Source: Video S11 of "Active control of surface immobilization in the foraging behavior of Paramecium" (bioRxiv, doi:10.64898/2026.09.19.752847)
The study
The authors ask why and how the single-celled freshwater ciliate Paramecium tetraurelia (strain 51) comes to rest on surfaces, using long-term tracking, drugs, mutants, high-speed imaging, flow measurements and simulation.

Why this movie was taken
It belongs to the high-speed recordings of cilia. The cell did not settle by itself: it is held on a glass coverslip with the bioadhesive Cell-Tak, in an inorganic solution (4 mM KCl, 1 mM CaCl2, Tris) with 11.5 mM NaCl added. It serves as the comparison for cells that came to rest unaided in the solution without added sodium. Transmitted light, no fluorescent marker, 20x objective on an inverted microscope; grey levels are optical contrast only. Recordings of this type were made at 500-700 frames per second; the playback speed is not stated. No clock, label or scale bar is visible. One cell is shown at a time within a black border; the orientation and framing differ between the first and last frames, and it is unsure whether they show the same cell.

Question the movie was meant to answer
How do the cilia on different parts of the cell move when the cell is held in place by an adhesive?

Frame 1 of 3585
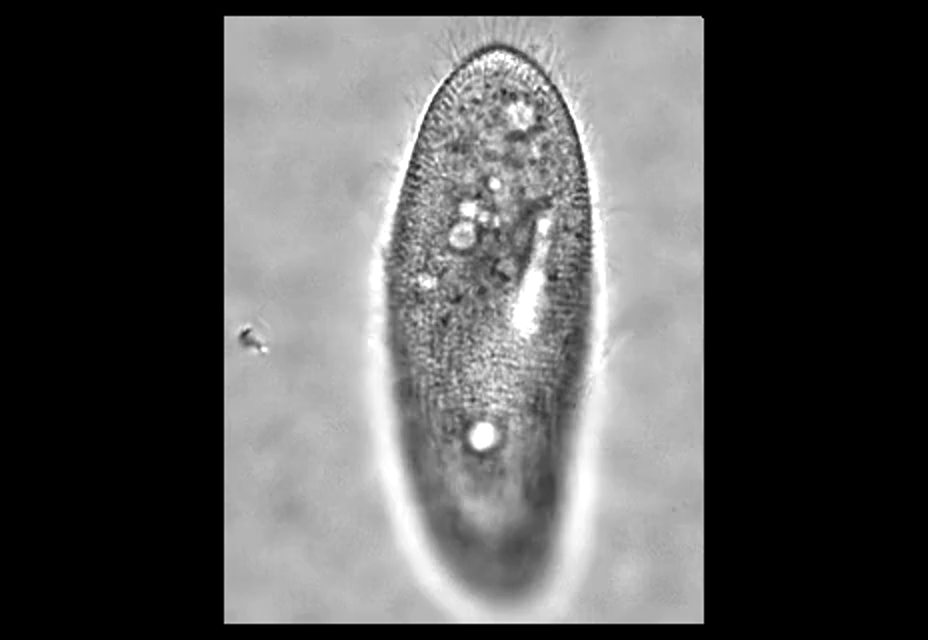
This is a single *Paramecium tetraurelia*, a cell that swims and feeds with thousands of cilia rooted in rows of basal bodies in its cortex. In each cilium, dynein motors slide microtubule doublets to make a power stroke and a recovery stroke, and neighbouring cilia beat slightly out of phase, as metachronal waves. Membrane voltage and calcium are known to set beat direction and frequency, while specialised oral cilia drive food toward the cytostome.

Here Cell-Tak holds the body, so ciliary force should pump water past the cell instead of propelling it. The experiment asks whether cilia in different regions keep beating when attachment is imposed by glue rather than reached by the cell itself.

The cell looks intact: it is elongated and smooth in outline, with fine cortical texture and refractile vacuoles. The bright oblique slit near mid-body is probably the oral cavity, and the round bright body beyond it may be a contractile vacuole. Cilia fan out around the sharply focused pole, and a few project from the flanks. The opposite pole is out of focus, probably because the cell is tilted, so its cilia cannot be judged. One frame cannot show whether any cilia are beating, or which pole is anterior.

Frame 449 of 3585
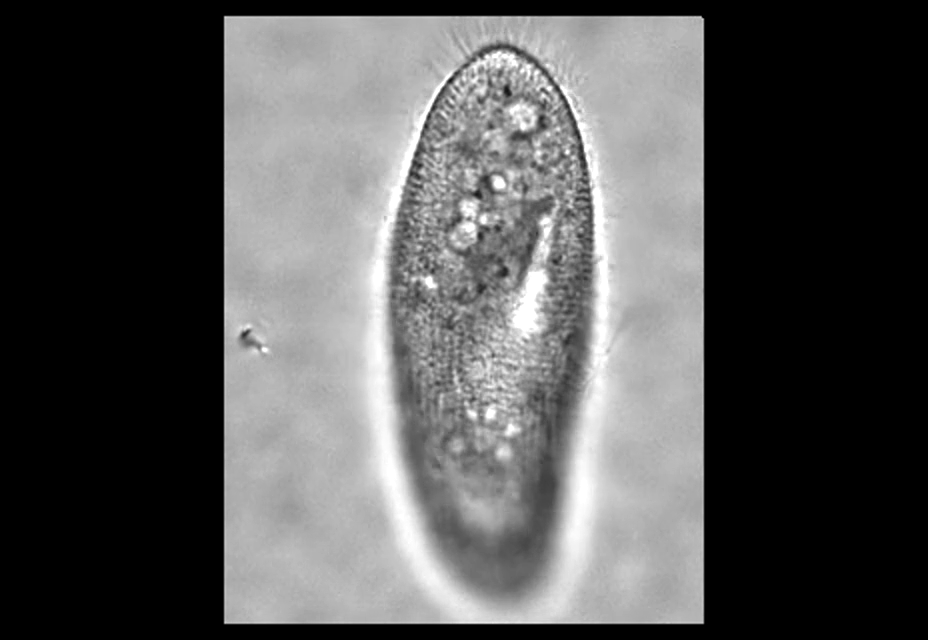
The glued cell expels water: its contractile vacuole empties, which confirms the earlier tentative identification. The vacuole stays round and full until about frame 169, then shrinks steadily and is gone by about frame 229, roughly 0.1 s if each movie frame is one recorded frame. Faint bright bodies beside it, already present by frame 103, are probably the ampullae of the radial canals. They brighten through and after the discharge, as expected if they are collecting fluid for the next filling.

In this dilute medium water enters by osmosis. From other work, proton pumps on the membranes around the canals drive fluid collection, and the vacuole then fuses with the plasma membrane at a pore. Discharge therefore suggests that osmoregulation continues under adhesive.

The body holds its place, but the oral slit flickers regularly, about once every 18 frames (28-39 Hz on the same assumption), which is probably oral cilia beating inside it. Cilia at the sharp pole change arrangement between closely spaced frames without one shared rhythm, consistent with beating. An oblique tuft on one flank keeps its shape from frame to frame and alters only slowly, so it does not beat; it may be a stuck bundle of cilia or a fibre.

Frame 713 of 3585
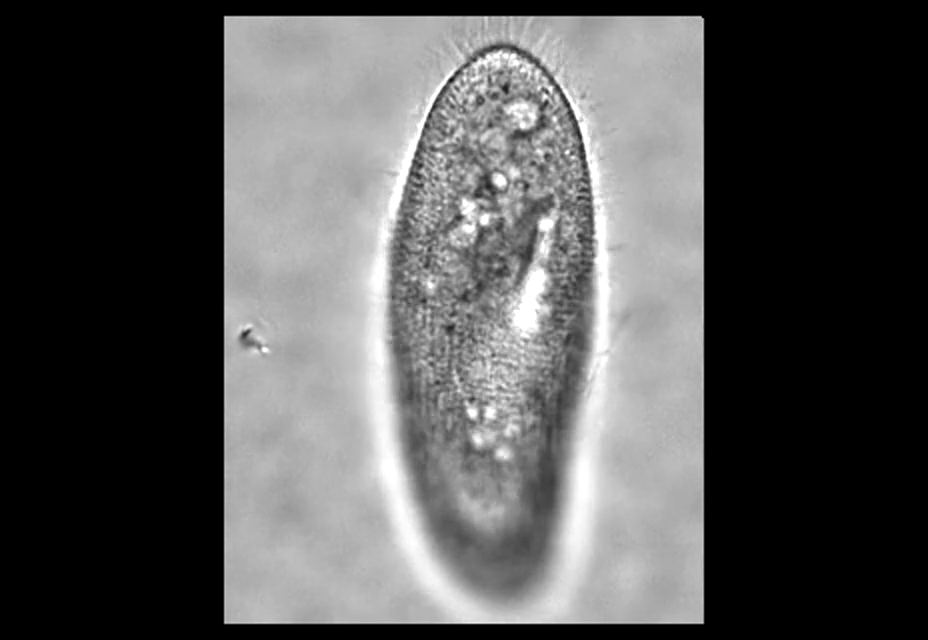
The glued cell begins to refill its contractile vacuole, probably from one of its ampullae. The presumed ampullae go on brightening until about frame 541. Then the one on one side of the group fades away by about 613, while a bright patch appears at the exact site of the emptied vacuole and grows until the current frame. An ampulla emptying into the collapsed vacuole would produce this coupled change, whereas a focus shift would not darken one spot and leave its neighbours bright. The vacuole is still small and irregular, and if each movie frame is one recorded frame the interval lasts only about half a second, so slow refilling need not mean slowed osmoregulation.

Inside the fixed cortex, small dark granules near the oral cavity change position, and a vesicle cluster beside it gradually loses its sharp outline. Cytoplasmic streaming probably carries them, so glue holds the surface without freezing the interior.

Cilia at the sharp pole and along the adjacent flanks keep rearranging, and the oral slit keeps its regular flicker, so body and oral cilia both continue to beat. The oblique tuft farther down one flank again keeps its shape.

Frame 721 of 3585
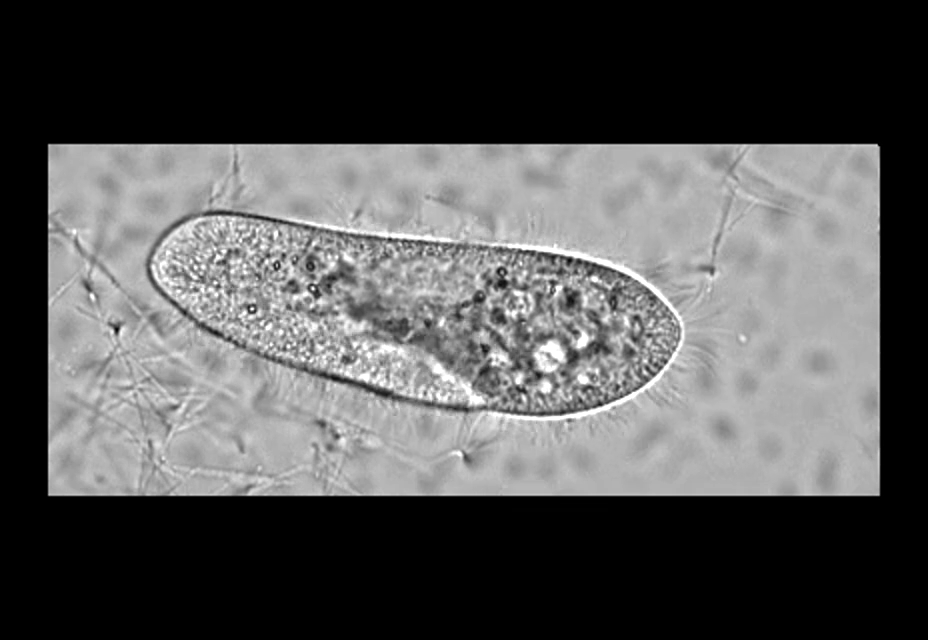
The movie has switched to what is most likely a second glued *Paramecium*, so nothing here continues the first cell's vacuole cycle. Its whole outline is in focus, and its polarity can be read. The bright oral region slants to the margin near mid-body, one pole is blunt and pale, and the tapered pole is packed with vacuoles, some probably food vacuoles, so the tapered pole is probably posterior. Small dark-ringed bodies may be cytoplasmic crystals.

Straight needles, some with dark tips, lie crossed around the cell, densest near the blunt end. They are probably discharged trichocysts, secretory organelles whose protein core expands into a shaft during calcium-triggered exocytosis. Gluing or handling may have provoked this, though the release itself is not seen and stray fibres remain possible. If so, this cell has been irritated, which matters when it serves as a comparison.

Long, gently curved cilia fan out from the tapered pole and shorter ones line the flanks, but too little time has passed since the switch to judge their beating.

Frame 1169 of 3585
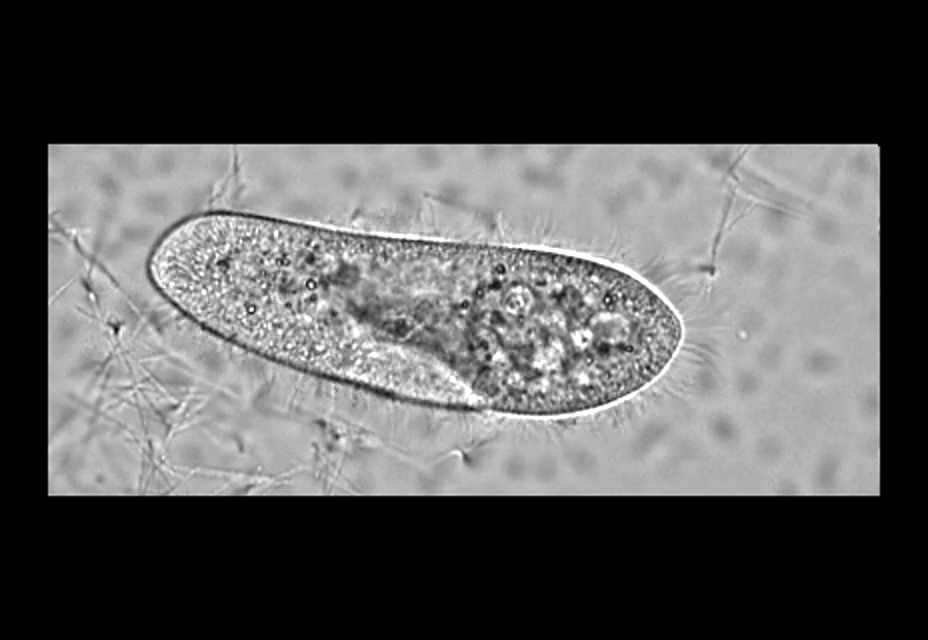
The second cell is also held fast while its interior keeps moving. Its outline and oral region hold their place, but the dark-ringed crystals shift relative to one another, and a pale rounded body becomes clearer and broader near the posterior pole. A large bright vacuole in the posterior half, with a dark bar inside, loses the bar, dims and turns granular step by step. It is probably a food vacuole whose contents turn or drift through focus. A contractile vacuole emptying is unlikely, because the change is gradual, the vacuole does not collapse, and no ring of ampullae appears.

Cilia along the flank opposite the mouth and just outside the oral region rearrange within a few frames, so they beat there. At the inner end of the oral region, a weaker regular flicker recurs about once every 18 frames, probably from oral cilia. The long cilia at the very tip of the posterior pole keep nearly the same fan even between closely spaced frames, while those on its shoulders move. From other work, the tail cilia of *Paramecium* do not beat [PMC8208649], which fits.

The needles stay put, so they are probably stuck to the adhesive-coated glass, and no new ones clearly appear.

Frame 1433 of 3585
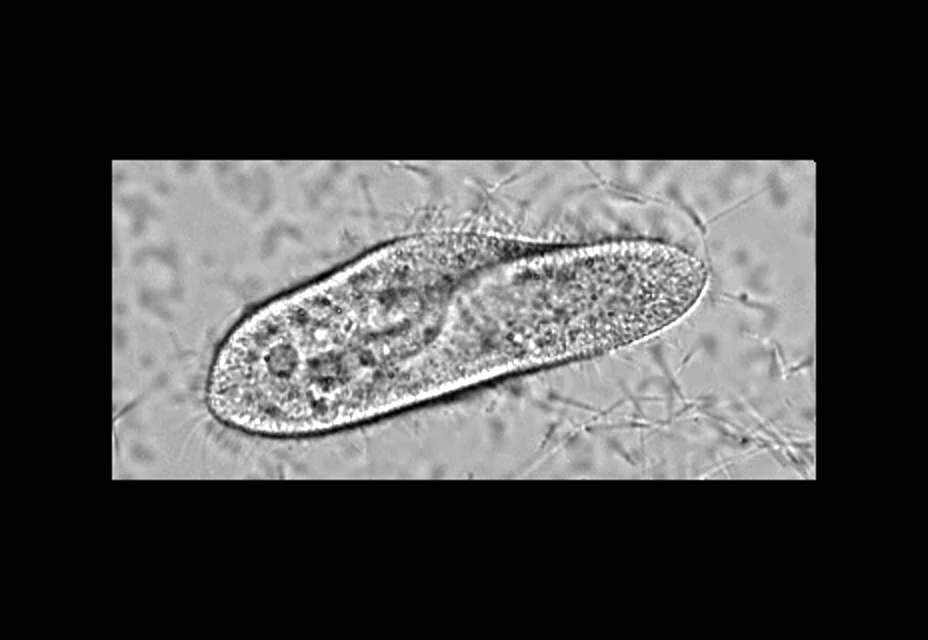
Until the movie changes cells again, the second *Paramecium* stays in the same state. The long cilia at the tip of its posterior pole keep nearly the same curved fan, while the shorter cilia on the adjoining flanks keep moving. This holds between closely spaced frames too, so it is a real regional difference rather than strokes missed between views. The granular vacuole remains in place and shows its rim again, so it did not discharge. The pale body near that pole persists without clear growth, so contractile-vacuole filling is not shown.

The cell now in view is probably a third one, lying so that its oral groove can be followed from a flank indentation into mid-body. The finely granular, narrower end is probably anterior, and the broader, vacuole-filled end posterior. A dark-rimmed round body there is probably a food vacuole. Short, regular striations under the surface probably mark docked trichocysts; if so, the needles around this cell represent only partial discharge. Cilia cross at many angles beside the groove, but their beating cannot yet be judged.

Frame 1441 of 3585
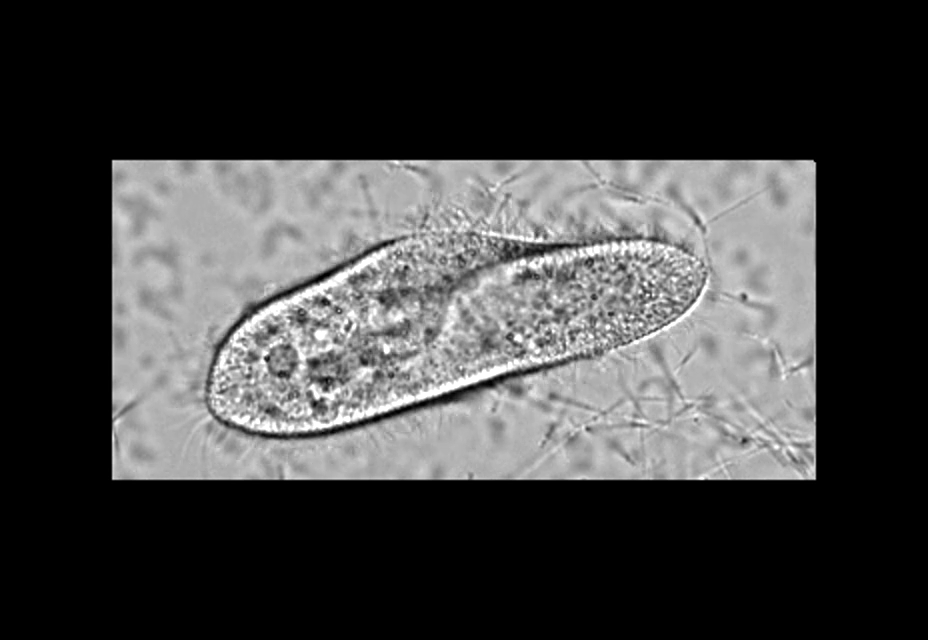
The third cell keeps its somatic cilia beating beside the oral groove while its body stays fixed. Cilia along the bulging margin next to the groove first cross at many angles, then stand as a more parallel, slanted row, and by the current frame have rearranged into more upright tufts. If each movie frame is one recorded frame, this took about 11-16 ms, probably part of one beat, since swimming *Paramecium* typically beat at tens of hertz. The stroke direction cannot be read from these cilia. The nearby needles hold their positions, so drift or a focus change is unlikely to explain the rearrangement.

Dark curved bands just inside the groove's inner end also change shape, while neighbouring granules and the dark-rimmed vacuole stay put. That is too fast and local for cytoplasmic streaming, so it probably reflects oral cilia beating in the buccal cavity. Cilia on the opposite flank vary only subtly, and the posterior fan is nearly unchanged, but this interval is too short to call either group still.

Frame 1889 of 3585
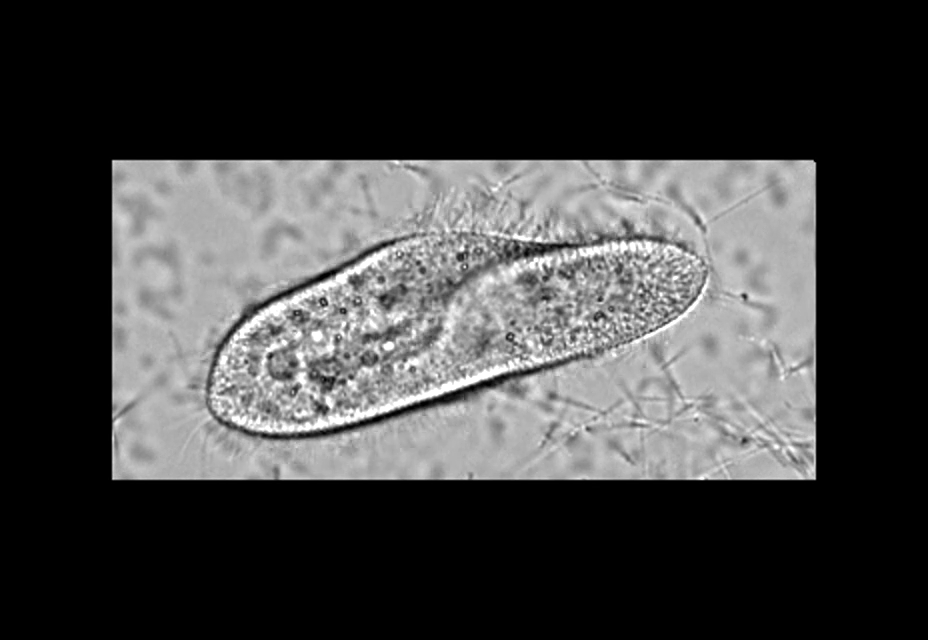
The third cell keeps beating the cilia of its oral apparatus, and the somatic cilia around its groove, while the glue holds its cortex. At the groove's inner end, dark bright-edged bands come and go with one steady rhythm, about one cycle per 15-16 frames. If each movie frame is one recorded frame, and no faster beat is hidden by the sampling, that is 32-45 Hz. The bands appear in the same place throughout, so they are probably oral cilia lining the buccal cavity and not a growing food vacuole; none is seen to form or detach.

Cilia on the bulging margin switch between crossed tufts and slanted, more parallel rows from one closely spaced frame to the next, but without a single shared rhythm. The long posterior cilia keep nearly the same fan on that timescale, so they beat weakly or not at all.

Inside, the cytoplasm moves more slowly. Dark-ringed bodies, probably crystals, become more distinct behind the groove, while the bright granules on its anterior side give way to a single dark-ringed one. The needles and cell outline stay equally sharp, so streaming through the focal plane is likelier than a focus change. The posterior vacuole loses its crisp rim, probably for the same reason.

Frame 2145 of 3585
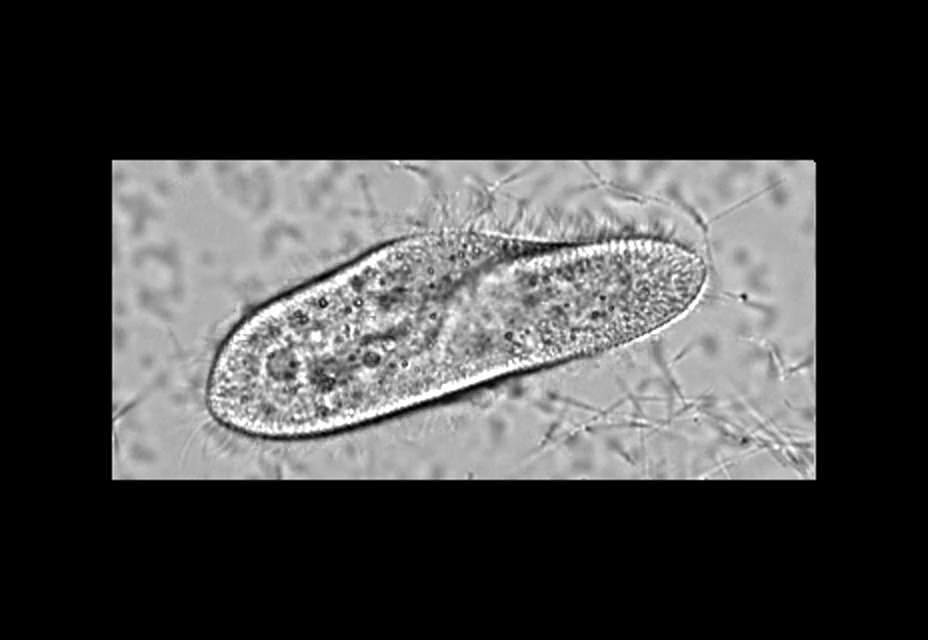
The third cell's oral cilia hold their rhythm, and somatic cilia keep beating beside the groove, while the cytoplasm moves slowly beneath a cortex fixed by glue. The dark band at the groove's inner end breaks up and re-forms at the same pace as before, still about one cycle per 15-16 frames, as beating cilia in the buccal cavity would make it do. Cilia on the bulging margin change their tilt and crossing without settling into one posture. The posterior fan again stays nearly the same between closely spaced frames, which supports weak or no beating there.

A small rounded body in the posterior half gains a sharper dark outline, most likely as streaming brings it into the focal plane. A bright granule beside it persists to the end; its outline alters briefly when the beating band passes over its edge. The rounded body sharpens where a fainter one already lay and does not arrive from the groove, so there is no evidence that it is a newly formed food vacuole.

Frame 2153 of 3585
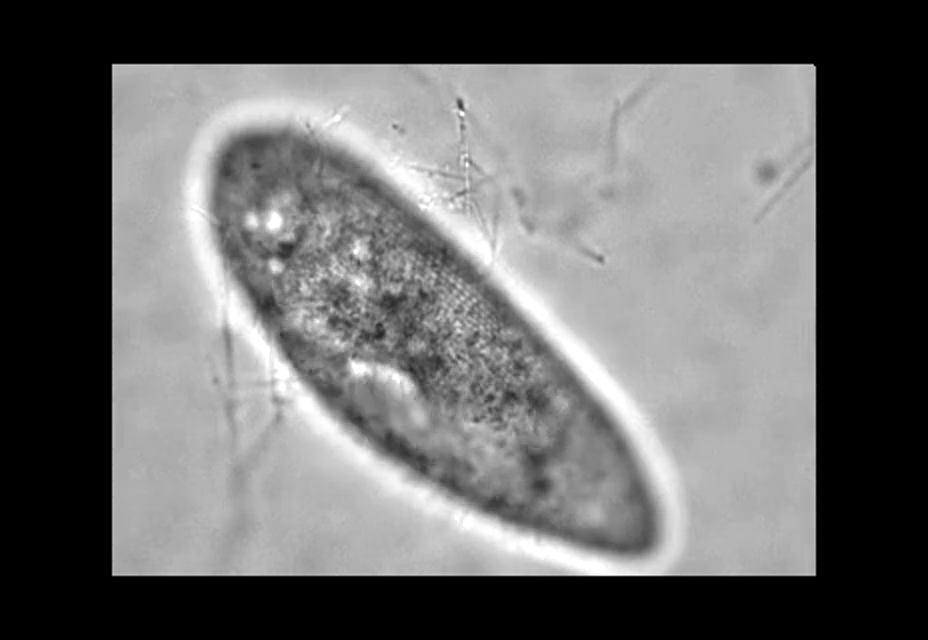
The movie now shows what is probably a fourth glued *Paramecium*, or a much lower focal plane, so the third cell's sequence ends here. The focus lies on the cell's surface rather than through its middle: a fine, regular lattice covers one side of the mid-body, while the margin is blurred and haloed. The lattice is probably the cortical units, the repeating compartments that hold the basal bodies and set the rows in which cilia stand. Several needles, again probably discharged trichocysts, are fairly sharp beside the cell. If they lie on the glass, this is probably the adhesive-facing surface.

The bright-edged, curved recess near mid-body is probably the oral opening. Bright bodies near the broader pole could be vacuoles or crystals; a contractile vacuole is not established, and polarity remains uncertain.

Marginal cilia are not resolved here, and this single view cannot show whether cilia over the lattice are beating. Their absence from the outline is a matter of focus, not evidence of loss.

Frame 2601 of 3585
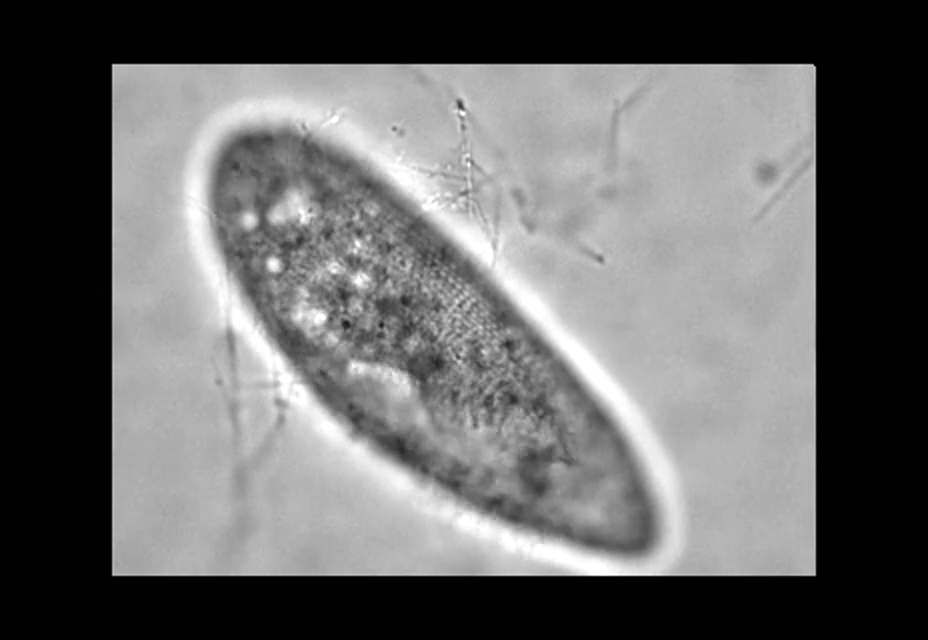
The fourth cell sends a metachronal wave of ciliary beating along its surface, while the cortex the cilia are rooted in stays fixed. Fine dark streaks between the oral recess and the narrower pole move as successive bands, travelling away from the recess toward that pole. About one band passes every 75 frames, or 7-9 Hz if each movie frame is one recorded frame. Bands that move in order mean that neighbouring cilia still beat in sequence under adhesive. The bright rim of the recess flickers faster, about once every 19 frames (26-36 Hz), so a second, quicker set of cilia, probably the oral ones, beats at the mouth. The wave's direction is not the stroke direction, which cannot be read, and cilia over the lattice remain unresolved.

Material just beneath the cortex moves, so the glue does not stop the interior. Near the broader pole, one of two bright bodies merges into a larger, irregular pale patch that develops beside it, and several tiny dark granules come into view farther toward mid-body. Because the lattice and needles stay similarly sharp, streaming through the focal plane is likelier than refocusing. Contractile-vacuole filling is possible for the pale patch, but it never becomes a round vacuole and no discharge is seen.

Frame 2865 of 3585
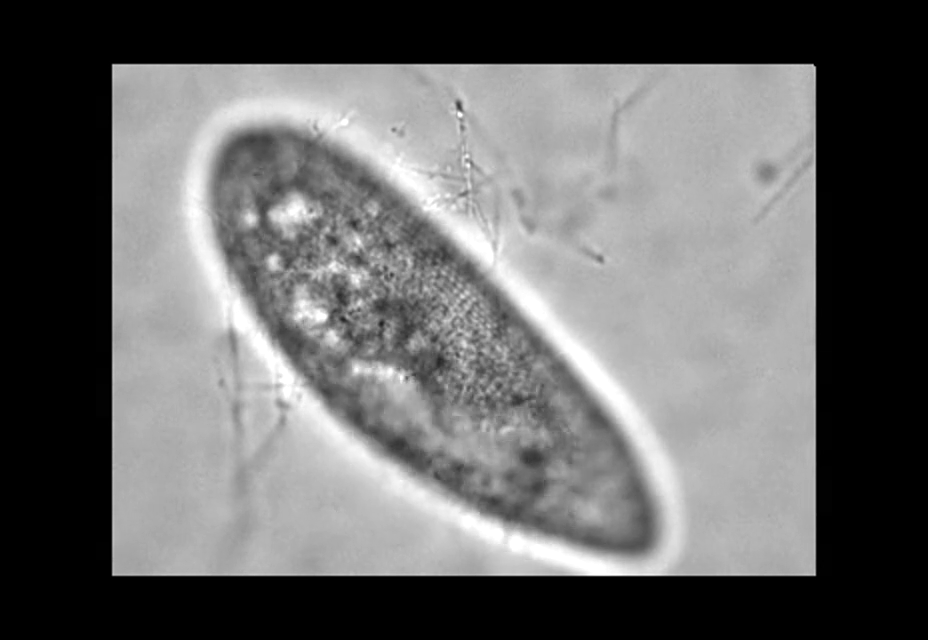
The fourth cell keeps its metachronal wave running to the end of its sequence. Dark streaks still appear along the lattice edge facing the pale strip, tilt, and pass in order toward the narrower pole, now about one band every 50-55 frames. That may be a slight quickening, or only variation over a few cycles. The lattice and needles hold their positions, so whole-cell movement cannot explain this. The recess rim goes on flickering about twice as fast, probably as oral cilia pass across it, so the mouth and the neighbouring rows beat at different rates.

The pale strip is probably the oral groove, which in *Paramecium* runs forward from the mouth, so the narrower pole is probably anterior and the wave runs forward. In other work the power stroke during forward swimming points toward the rear and right, so a wave need not travel the way its cilia push.

Toward the other pole, the irregular pale patch slowly brightens while two small bright bodies nearby dim. This again fits slow cytoplasmic streaming; without rounding or discharge, contractile-vacuole filling remains unsupported.

